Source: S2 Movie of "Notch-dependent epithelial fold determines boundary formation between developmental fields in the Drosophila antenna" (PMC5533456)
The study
The authors use the Drosophila larval eye-antenna disc to ask how neighbouring developmental fields are kept apart. They focus on the A1 fold, an epithelial fold between the proximal A1 segment (expressing Lim1) and the more distal antennal segments (expressing Dll, central).

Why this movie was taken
To test acute, local loss of myosin function. An early third-instar disc expressing Sqh-GFP (myosin regulatory light chain, green) is cultured ex vivo. Random RFP clones (magenta) were induced 24 h before culture. Chromophore-assisted laser inactivation (CALI) of Sqh-GFP is applied in the yellow box, next to but not including RFP cells. The opening shows pre-CALI xy (left) and xz (right) views; the dashed line (xy) and arrows (xz) mark the A1 fold. RFP clones near the box start mostly in the Dll field. Post-CALI, left is GFP plus RFP; right is RFP alone with tracked spots and time-coloured trails. Arrowheads mark RFP cells of the overlying peripodial layer. A zoomed single xy slice and overall trajectories are also shown. Stacks are 6 min apart; clock is hh:mm:ss after CALI, to about 14.5 h. No scale bar is visible in the frames supplied.

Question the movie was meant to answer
How do the A1 fold and the positions of nearby RFP cells behave over time after local inactivation of Sqh-GFP?

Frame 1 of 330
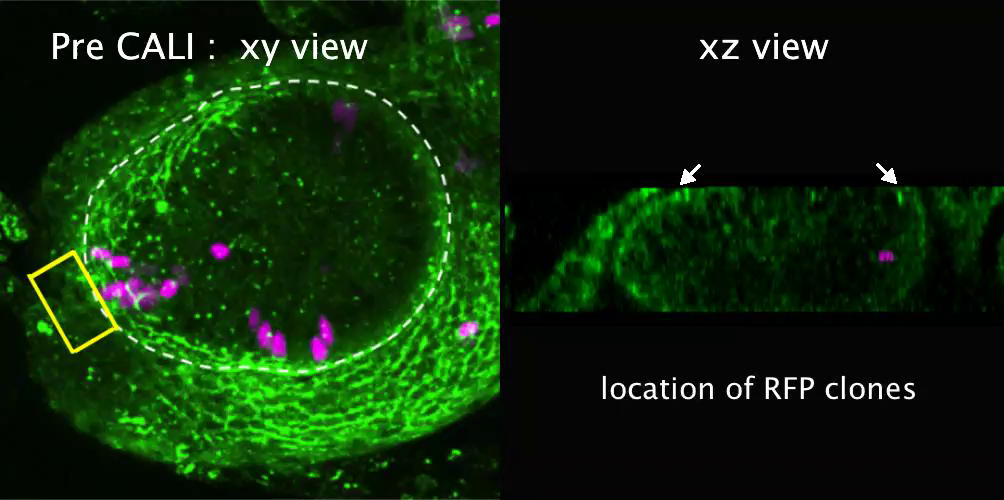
The antennal disc is a folded epithelial sac whose cells are already committed to different proximal-distal fates but still dividing and able to mix. A circular furrow, the A1 fold, encircles the central Dll-expressing field and separates it from the surrounding Lim1-expressing A1 cells. Non-muscle myosin II, reported here by its light chain Sqh-GFP, pulls on cortical actin; in other epithelia, such tension can bend the sheet and keep neighbouring populations from intermingling. Whether it does so here is what the experiment asks.

Before CALI the fold appears intact. Myosin outlines a dense network of cells around the ring, strongest along one flank, while the enclosed centre is dim and speckled, probably partly because its apical surfaces lie in other planes. In cross-section the epithelium curves around on both sides of the central field at the marked fold positions.

The RFP clones, induced a day earlier, are small groups. One cluster sits just inside the fold beside the target box, and others lie farther along the inner margin. Because the box excludes RFP cells, their myosin should not be directly inactivated, so any later crossing would point to loss of the fold or its local tension rather than damage to the labelled cells. Clones next to untreated fold offer an internal comparison.

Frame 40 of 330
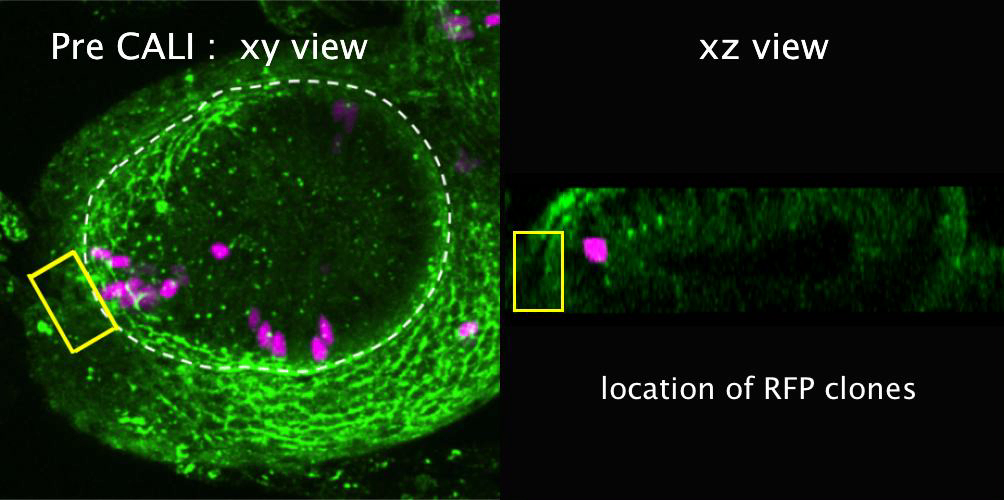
The disc is still in its untreated state. The plan view is one held image, so it cannot report movement, while the cross-section steps through successive planes of the same tissue; RFP cells that appear or shift are different parts of the clones, not migrating cells.

The sections add depth to the A1 fold. On the target side, a sloping outer layer rich in Sqh-GFP and a curved inner one converge near the marked fold, then separate deeper in the tissue. These are probably the facing surfaces of the furrow, where myosin concentrates at apical cortices, although the peripodial layer could contribute to the outer signal.

The CALI volume takes in part of this myosin-lined wall below the top of the disc. The nearest RFP cells lie immediately to its Dll-field side, separated from the A1 side by that wall. Its persistence from plane to plane suggests a continuous barrier before treatment, making this the baseline for judging any later crossing.

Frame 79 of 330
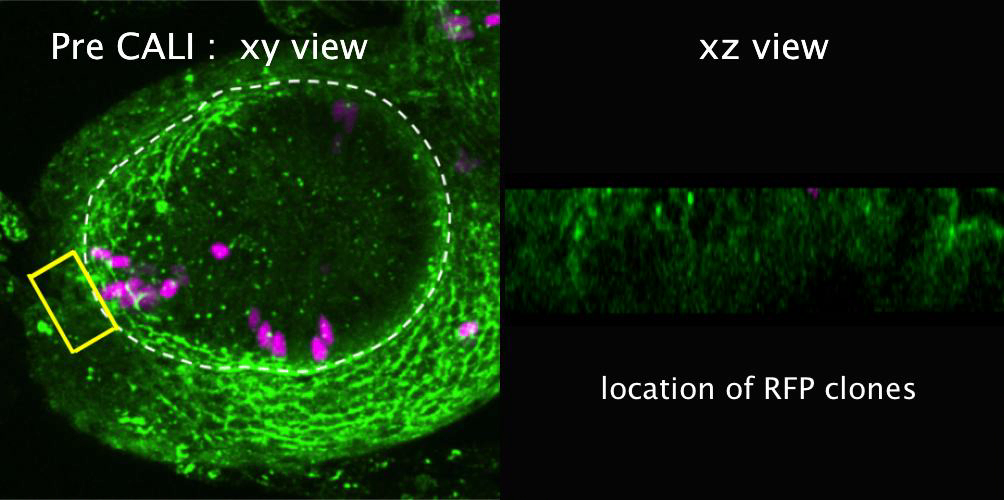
The disc is still untreated, and its plan view remains the same held image, while the cross-sections finish passing through the clone beside the target and leave the CALI volume behind. RFP cells that grow and vanish in section are the near and far edges of a clone.

The main group spans several planes as a compact patch, probably sister cells still in contact a day after induction. It lies on the Dll-field side, mostly shallower than the CALI volume, and at its closest just meets the upper inner edge. A few RFP cells lie much deeper, and thin slivers touch the top, where some could be peripodial. Depth therefore matters when judging later crossing, because cells in different layers can overlap in plan view without mixing.

The myosin-lined wall becomes faint and diffuse in several of these planes, so my earlier suggestion of a continuous barrier is less secure; oblique sectioning may explain this.

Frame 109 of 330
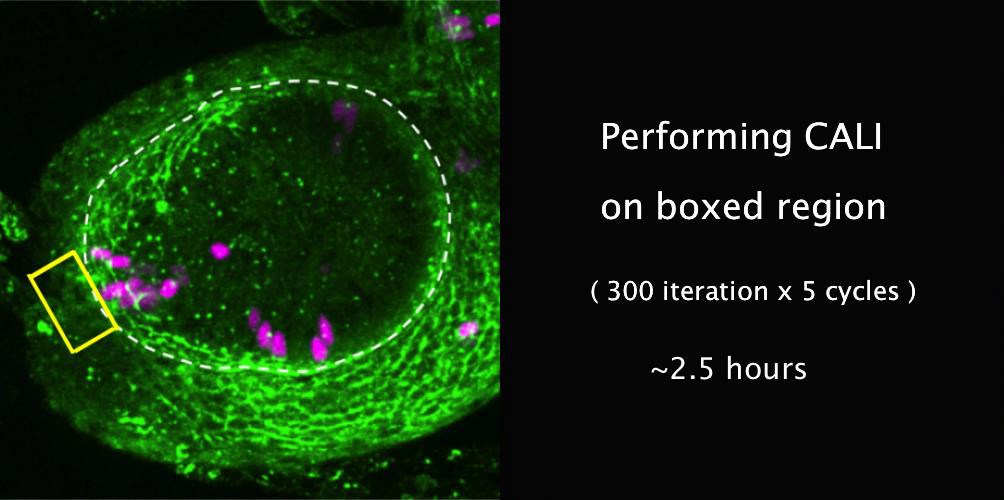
The disc is about to lose, or is losing, myosin function in one short stretch of its A1 fold, but the plan view is still the untreated tissue, so no response can be read yet. CALI excites GFP to generate short-lived reactive oxygen that damages Sqh and probably close neighbours. Dimming alone could be bleaching.

The last baseline sections strengthen the case for an intact fold. The myosin-lined wall, faint earlier, returns as curved layers on both flanks, with a dark cleft between facing layers on the target side. This favours plane-dependent visibility over a real gap. The RFP cells here lie inside these walls, mostly shallow; one reaches the top of the stack.

Five cycles over about 2.5 hours probably counter replacement by fresh or undamaged Sqh-GFP. Cells may therefore relax or begin shifting before the post-CALI clock starts, so its first image need not match this baseline.

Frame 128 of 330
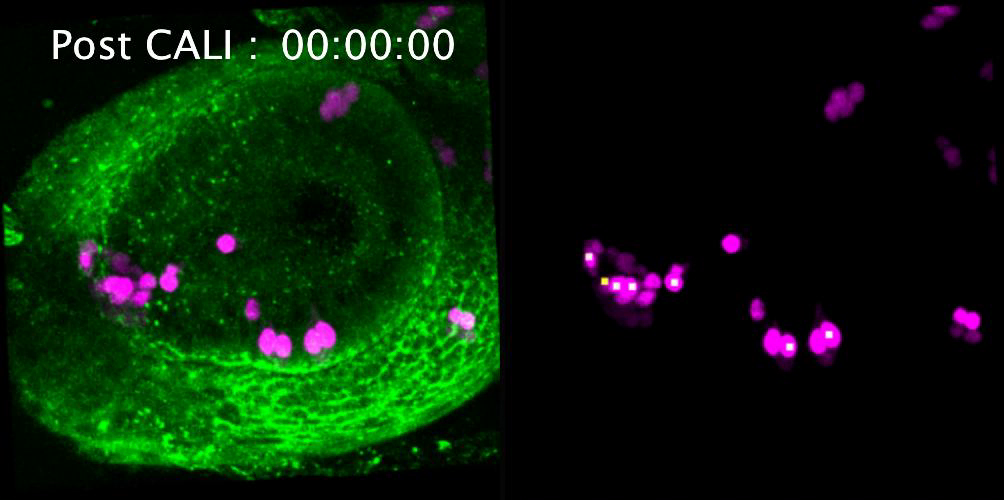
The disc comes out of CALI with its overall architecture intact but with myosin signal lost locally: the Dll field is still enclosed by a curved fold, a strong Sqh-GFP network persists along the untreated flank, and the fold beside the target has dimmed sharply. Before treatment that stretch carried nearly as much Sqh-GFP as the untreated flank; now it carries about a third, and its edge is hard to follow. The dimming is confined to the target side, so it is not general fading. It fits local inactivation, but bleaching in the box would look the same, so lost contractility is not yet shown. Myosin also looks more diffuse on the neighbouring flank, perhaps because the imaged depth has changed.

The RFP cells have largely kept their neighbours and order through the roughly 2.5 hours of treatment. The cluster is still packed at the inner margin, with its outermost cells close to the fold, and the clones farther along remain inside it. No crossing is evident. If myosin tension holds this boundary, its loss has not caused immediate mixing; cells may still need time to rearrange or the fold to open. The marked cells now provide the starting positions.

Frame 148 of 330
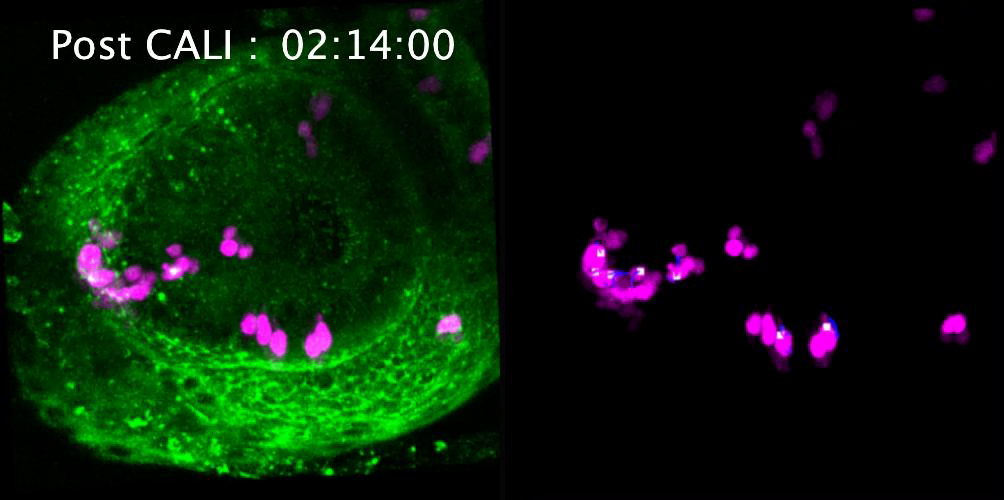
The Dll-field cells beside the inactivated stretch jostle locally but do not cross into A1 during these first two hours. The cluster's cells exchange positions and settle into a crescent along the inner margin. One tracked cell moves outward by roughly half a nuclear width and ends closer to the fold line but still inside it, while others shuffle or move inward. The outermost cell looks larger and brighter within about 20 minutes, probably from rounding or a change in depth, then holds its place. Losing myosin function here therefore has not rapidly opened a route for mixing; adhesion, remaining myosin or the folded geometry may still hold the cells back.

Sqh-GFP strands soon curve from the untreated flank toward the cluster, and the signal along the treated stretch rises from about a third to a little over half of that on the untreated flank, so the fold edge is easier to follow than at time zero. This could be partial myosin recovery or a shift in tissue depth. Along the untreated flank, RFP cells shuffle but stay inside the bright edge.

The isolated cell in the Dll field stays round for about 1.5 hours, then gives way to three smaller bodies, more suggestive of fragmentation and death than of simple division, though hidden neighbours could have come into view.

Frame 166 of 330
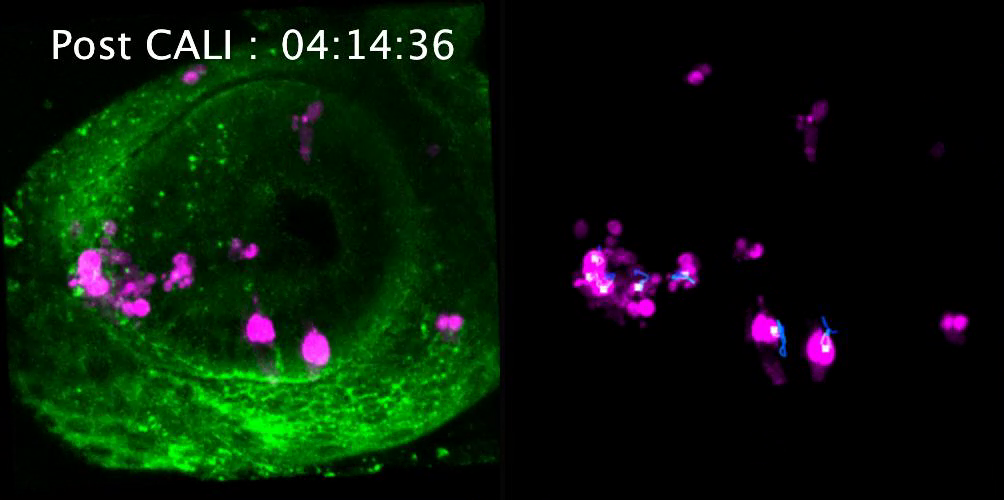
The Dll-field cells still do not clearly breach the boundary, and along the untreated flank they appear tethered to the fold. One cell body moves to the Sqh-GFP-rich edge by about 2.5 hours, then draws back by 3.5 hours, leaving a faint RFP stalk reaching that edge. In other pseudostratified epithelia, nuclei travel within elongated cells around division, which would explain this better than migration; the shuffling I noted earlier was probably partly such movement.

Beside the inactivated stretch, the crescent loosens into a large outer mass and scattered small bodies, some slightly farther outward, yet the tracked cells make little net progress. Some small bodies could be fragments, and the faint outer ones may lie in another layer.

The isolated Dll-field cell's remains break up and dim, strengthening the case for death. A dark cleft also emerges along the opposite flank as the central gap widens, suggesting that the disc is changing shape or depth more broadly, not just at the CALI site.

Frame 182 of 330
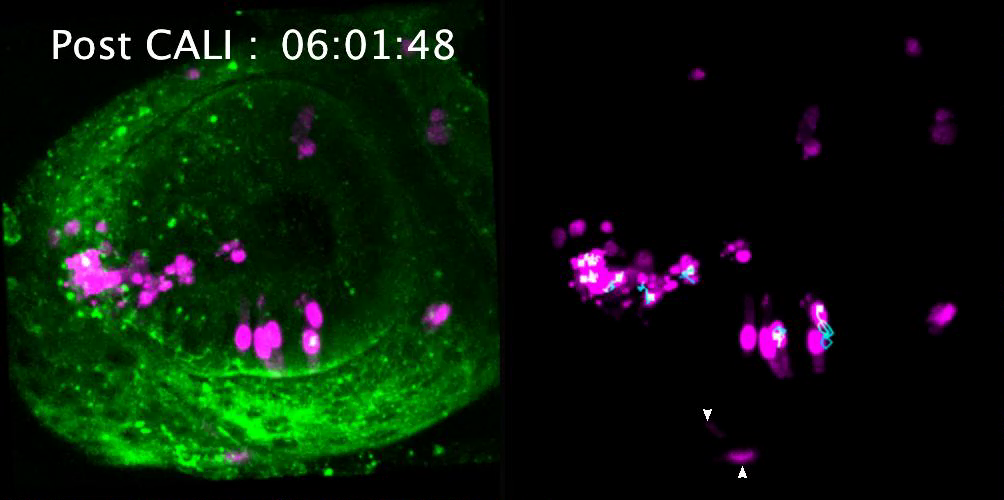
The boundary beside the inactivated stretch starts to leak. Two tracked cells of the outer mass, which had kept to the inner side of the fold for the first four hours, now straddle its line and end about half a nuclear width beyond it. The step is small, and the fold edge leading toward them becomes less continuous, which could mean local flattening or a depth change. The outer mass also becomes lumpy and surrounded by small RFP bodies, suggesting fragmentation, perhaps from collateral damage or culture stress.

Along the untreated flank, the Dll-field cells keep reshuffling without crossing. The two large RFP bodies near the fold at 4:14 separate again into pairs of elongated bodies. The same bodies were distinct in the hours before, so these are probably neighbouring nuclei that slid over one another rather than cells that divided. A third body beside one pair brightens, and faint stalks still reach the Sqh-GFP-rich edge. Their looping tracks end inside it, supporting nuclear movement within tethered cells.

The flattened RFP cells appearing beyond the fold are marked as peripodial, so they are not escapees. The central gap I described as widening now fades, making a depth change more likely.

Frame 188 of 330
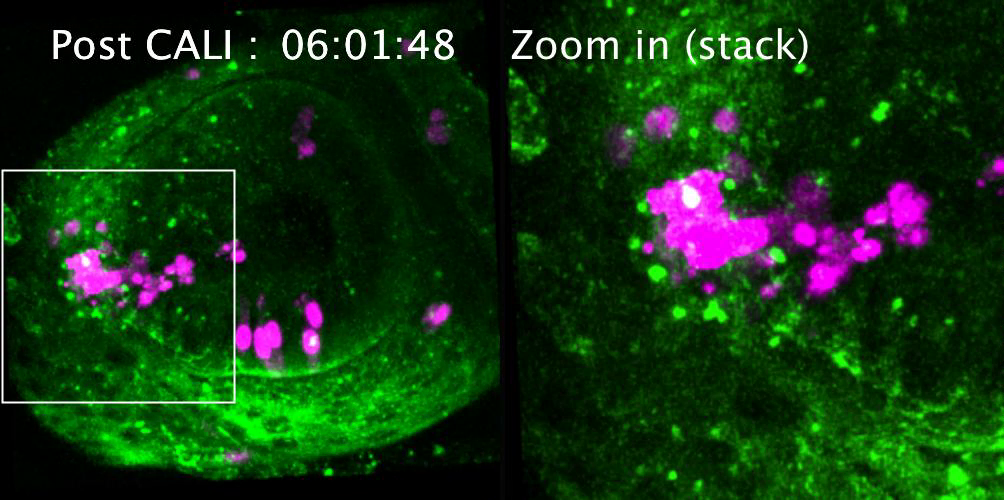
The disc is paused at 6:01:48, so no cell has moved; the enlargement instead shows the state of the tissue beside the inactivated stretch. The fold lacks a clear, continuous myosin edge here. Sqh-GFP strands from the untreated flank break up as they approach the RFP cluster, giving way to diffuse signal and scattered bright dots. That fits a lasting local loss of organised actomyosin, or a fold that has flattened, although bleaching and a stacked projection could also hide a thin edge.

Without that edge, the stack alone cannot show which side of the border the outermost cells lie on. The outer RFP mass is lobed, with fainter bodies lying apart from it, possibly in another layer. The rounded Sqh-GFP blobs around it, and one overlapping spot within it, could be debris, but similar blobs are scattered over untreated discs in the companion experiment without CALI, so they are weak evidence of laser damage. A single plane would help to place the cells.

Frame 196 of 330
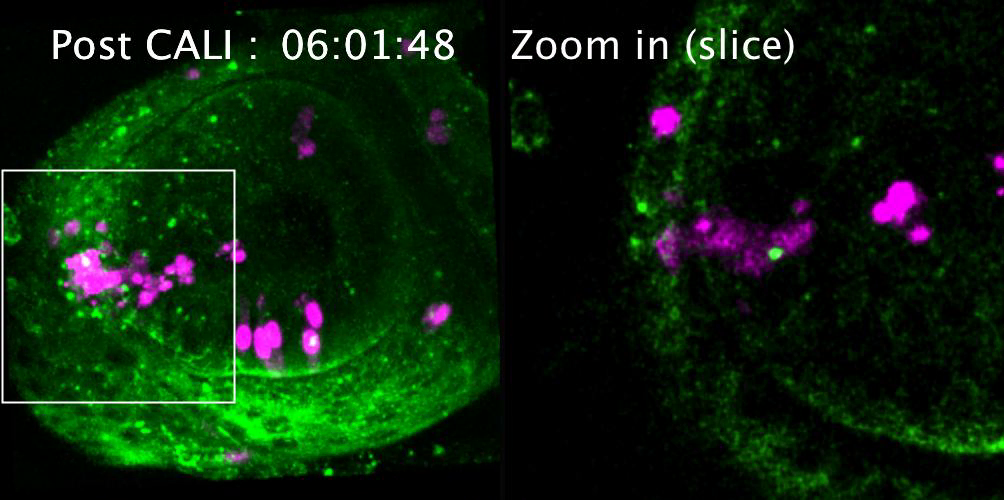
The clock is still at 6:01:48, so no cell has moved, but the single plane shows the inactivated stretch without overlapping layers. Along the untreated flank, Sqh-GFP still forms a thin, nearly continuous fold edge, with a dark gap separating it from the outer tissue; the edge fades out before it reaches the RFP cells. No comparable edge separates those cells from the diffuse myosin band at the disc's outer margin. The gap therefore is not just a product of stacking, and a locally flattened or opened fold is one explanation. However, this plane also shows no thin edge along the neighbouring flank beyond the box, so bleaching or a tilt out of the plane remains a real alternative.

The RFP group becomes a dim, elongated band whose outer end meets and overlaps that outer myosin band. Dll-field cells may thus be in contact with A1 tissue, perhaps the start of crossing, but without a Lim1 or Dll marker their position alone cannot prove it. Most of the bright lobed mass lies at other depths, so its outline overstated the spread within one layer. One compact Sqh-GFP dot remains inside the band, still consistent with debris.

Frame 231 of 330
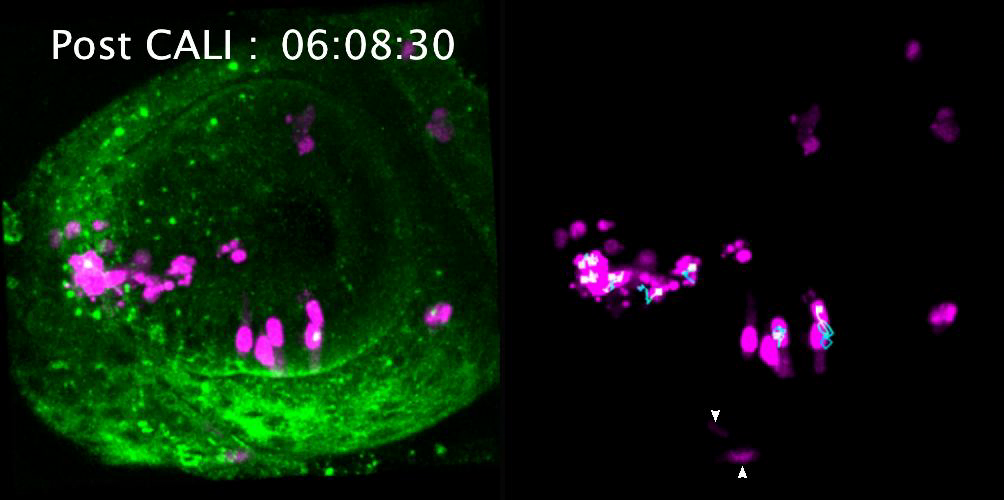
Two Dll-field cells beside the inactivated stretch appear to have slipped past the A1 fold late in the first six hours. Their full paths show that they spent most of this time looping along the inner side of the mapped fold. One began on the line and the other clearly inside it, and neither strayed clearly beyond it for about four hours. After that the paths straddle the line, and both end about half a nuclear width on the A1 side. They look more like repeated testing of a boundary that finally gives way than steady migration, as expected if local myosin tension had been holding cells back.

The evidence is still modest. The fold is drawn through the stretch where its myosin edge has faded, the steps are small, and nuclear movement could contribute. A general tissue shift is unlikely, because the tracked cells on the untreated flank do not move the same way.

As culture resumes at 6:08:30, the clones barely move. Along the untreated flank, RFP cells remain inside the intact Sqh-GFP edge.

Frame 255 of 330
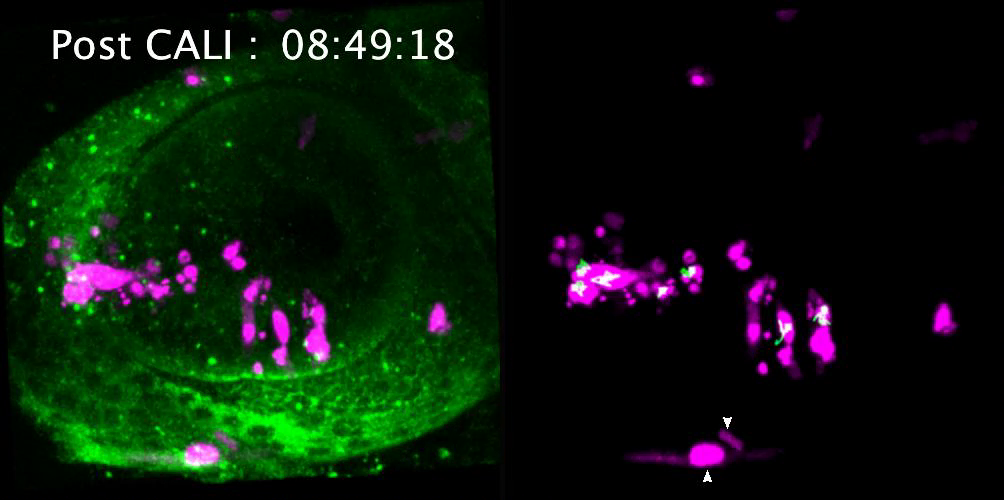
The two Dll-field cells that passed the fold line beside the inactivated stretch stay beyond it and do not return, edging only slightly farther into A1. Around them the lobed mass pulls into a wedge from about 7 h, lengthening along the inward-outward axis and narrowing toward the Dll centre. Their tracks still loop, so the breach proceeds slowly but holds. The surrounding small round bodies persist, fitting debris, and no continuous myosin edge returns here.

Along the untreated flank, one RFP body descends to the Sqh-GFP-rich edge at about 7 h, becomes a row of small pieces by 7:29, then scatters as round dots. Death seems likelier than a simple division, so cell damage is not confined to the CALI side. Its neighbours spread inward along faint stalks, as nuclei moving within tethered cells would, and all stay inside the edge.

The brightening flat cell with long, thin extensions is marked peripodial. Another RFP body beyond the opposite flank, glimpsed on and off since about 4 h, becomes steadily bright from about 7 h, so it probably moved fully into the imaged depth.

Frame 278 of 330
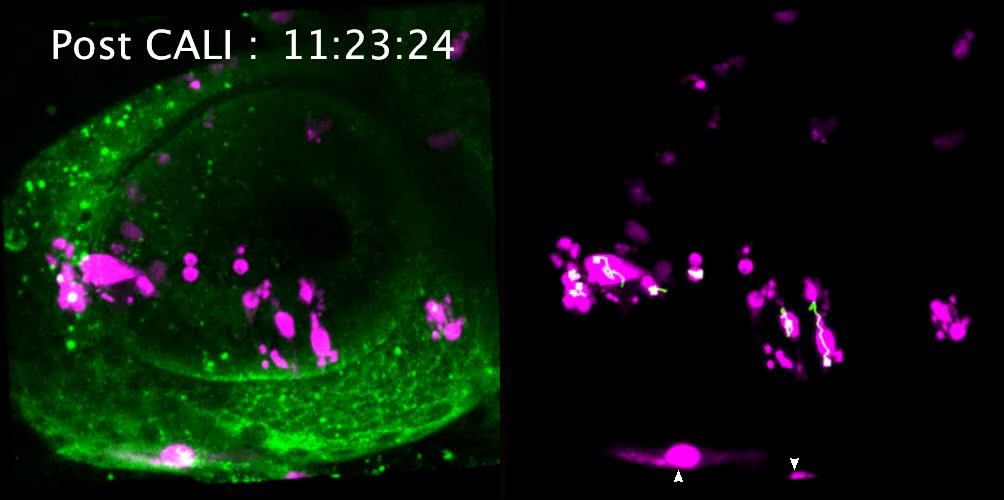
Beside the inactivated stretch, the cluster separates into an outer knot of RFP bodies and a teardrop-shaped cell, as the escaped cells make a clear advance into A1. The two tracked bodies in the knot move outward by about half a nuclear width, mostly between 8:30 and 10:30, and reach about one nuclear width beyond the fold line. The teardrop's tracked body stays on the Dll side, although it edges outward and the tail of the earlier wedge shortens. A dark cleft sharpens along the neighbouring flank but fades before reaching the cluster; if its curve is extended through this gap, the knot lies on the A1 side and the teardrop near the line, consistent with a slow local breach. However, many outer bodies are small and round, so some may be debris rather than invading cells.

The untreated flank provides a useful contrast. One tracked body travels farther than any beside CALI, heading to the Sqh-GFP-rich edge mostly between about 9:40 and 10:30, then stops just inside it. Nuclear movement within a tethered cell probably explains this, so mobility alone does not produce crossing; the intact fold may set the limit.

In A1 tissue far from the box, a compact RFP clone breaks into a clump of small bodies from about 9 h, suggesting death and continued culture stress.

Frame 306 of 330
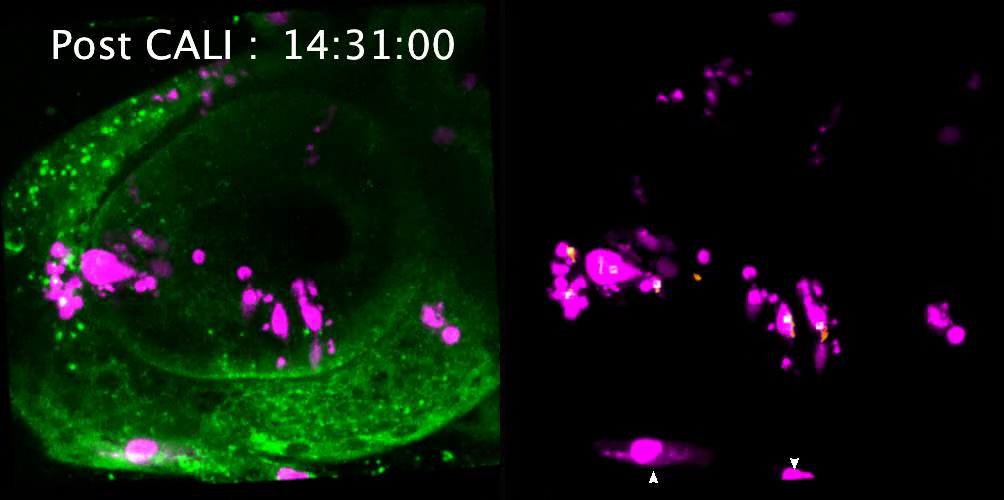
Beside the inactivated stretch, the separation between the outer knot and the teardrop-shaped cell now looks stable. Over three hours the knot does not return to the Dll field: one of its tracked bodies slides a short way along the disc margin, mostly before 13 h, and the other steps a little farther outward by about 13:30. The teardrop makes no net advance. The dark cleft of the neighbouring flank now runs almost to the cluster and, if continued, would pass between the two. This strengthens the case that some Dll-field cells ended up on the A1 side, although many knot bodies still look like debris.

Along the untreated flank, the body that had stopped at the Sqh-GFP-rich edge starts to withdraw inward soon after 11:30 and continues through 14 h, leaving a faint process toward the edge. Such a return supports nuclear movement within a tethered cell held inside the intact fold.

A tracked round body in the Dll field disappears by 13:30, probably cleared debris. The marked peripodial cell glides over the disc independently of the cells below.

